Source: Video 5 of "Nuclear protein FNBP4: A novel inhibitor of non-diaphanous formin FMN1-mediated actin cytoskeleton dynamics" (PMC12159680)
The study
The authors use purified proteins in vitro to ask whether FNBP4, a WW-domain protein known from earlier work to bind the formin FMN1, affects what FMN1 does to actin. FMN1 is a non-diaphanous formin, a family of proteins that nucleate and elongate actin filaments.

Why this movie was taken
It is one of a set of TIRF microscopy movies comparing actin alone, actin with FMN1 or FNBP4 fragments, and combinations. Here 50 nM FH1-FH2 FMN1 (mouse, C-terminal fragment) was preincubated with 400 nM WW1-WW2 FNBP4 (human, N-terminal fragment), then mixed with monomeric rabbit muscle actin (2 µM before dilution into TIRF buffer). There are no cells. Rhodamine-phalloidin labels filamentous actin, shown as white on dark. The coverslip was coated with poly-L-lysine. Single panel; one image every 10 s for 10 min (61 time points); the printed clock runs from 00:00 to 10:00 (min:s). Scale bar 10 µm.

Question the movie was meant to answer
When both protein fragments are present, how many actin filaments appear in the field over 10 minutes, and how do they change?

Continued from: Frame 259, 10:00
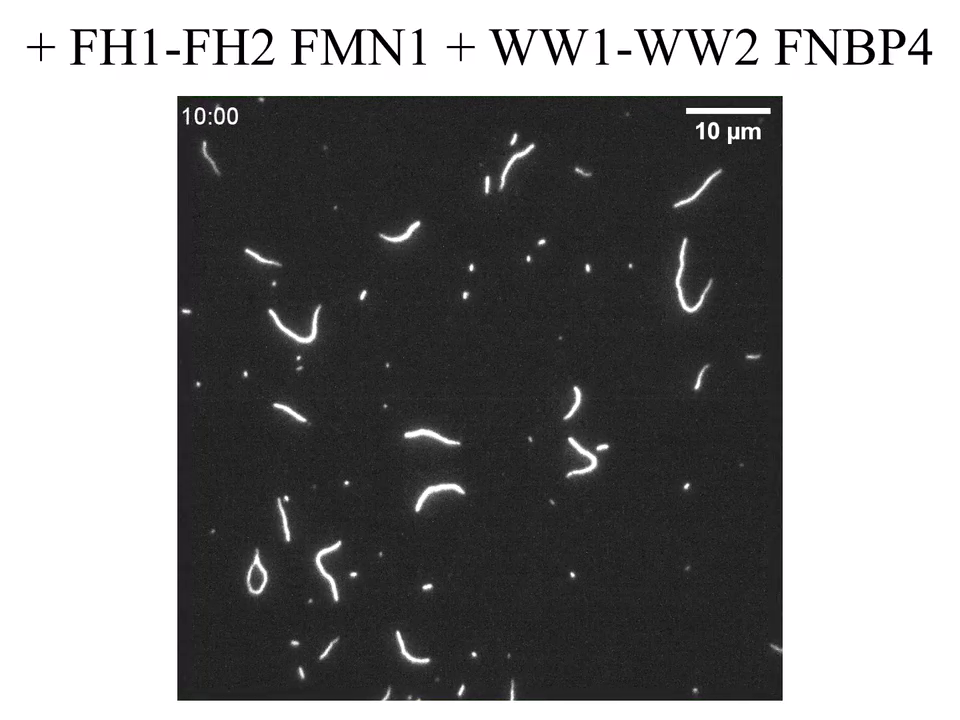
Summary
Purified actin builds filaments here without cells. Formins generally stabilize early actin assemblies through FH2 and hold barbed ends, while FNBP4's WW domains probably dock on FMN1's proline-rich FH1. Rhodamine-phalloidin marks and stabilizes the polymer, and poly-L-lysine captures it.

At 00:00 the surface holds one filament about 5 µm long, two short rods and about ten puncta. Long filaments then appear within single 10 s intervals, including a 13 µm U by 00:10 and 9–10 µm filaments by 01:10. Growth in place would need over 300 subunits per second, against a known free barbed-end rate of about 20–25 [PMC4375888], so these almost certainly assembled in solution and landed. A hooked filament arrives by 03:00, and a teardrop loop settles in two steps between 04:50 and 05:00. Arrivals lull after 06:10, then resume at 07:40 and continue to 10:00. The few filaments that seem to extend do so too abruptly for polymerization. Otherwise bound filaments neither lengthen nor shorten visibly, and none leaves.

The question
The movie clearly shows what appears in the field: filaments longer than 2 µm rise from one at 00:00 to six or seven at 01:10, eight to ten at 03:50, about fifteen at 07:50 and twenty at 10:00, counting those cut by edges. Their total length, with the rods, reaches roughly 130–140 µm. A few dozen rods and spots accompany them, some of which may be aggregates. Once bound, filaments stay and keep their lengths, as the U, kinked and hooked filaments show from capture to 10:00.

The counts mostly record capture, so they do not give a nucleation rate. Alone, this movie cannot say whether FNBP4 inhibits FMN1, but the companion movies, measured the same way at 10:00, suggest it does. FMN1 alone gives about 60 filaments and 530 µm. Actin alone gives about 27 and 120 µm, and the FNBP4 fragment alone about 19 and 110 µm. With both proteins the field resembles actin without formin. FNBP4 lacking WW1 leaves FMN1 active (about 66 and 600 µm), and FMN1's FH2 without FH1 stays active beside WW1-WW2 (about 51 and 390 µm). That pattern fits WW1 acting through FH1. It rests on one field per condition, assumes similar capture, and does not separate nucleation from elongation.

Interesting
1. Bound filaments do not visibly elongate, although those in solution reached 13 µm: their median change is close to zero, where free ends in 2 µM actin would add about 3.5 µm per minute. Filaments in the actin-only movie stall too, so neither FMN1 nor FNBP4 is required. Monomer may be depleted after dilution, or poly-L-lysine may hinder the ends; surface tethers are known to change elongation rates [PMC4375888]. I am confident of the stall, not of which cause dominates. Adding fresh labelled monomer and varying the tethering would separate these.

2. Several filaments hold tight bends, and one closes into a loop barely 2 µm wide, although vertebrate actin has a bending persistence length near 9 µm [PMC11786770]. Surface contacts probably pin shapes adopted while landing; filaments also look more bent at higher tether density in other work [PMC4375888]. Crosslinked ends could close the loop, but not necessarily through formin, since a loop settles in the same way in the movie with FNBP4 and no FMN1. Confidence is moderate for pinning, low for crosslinking. Sparse biotin tethers and electron microscopy of loops would test this.

3. The hooked filament and a short rod appear together, almost touching at the bend. The filament may have snapped while landing, which would inflate counts, or two may have been tangled. Confidence is low. Faster imaging, gentler mixing and two-colour mixtures of preformed filaments could distinguish breakage from association.

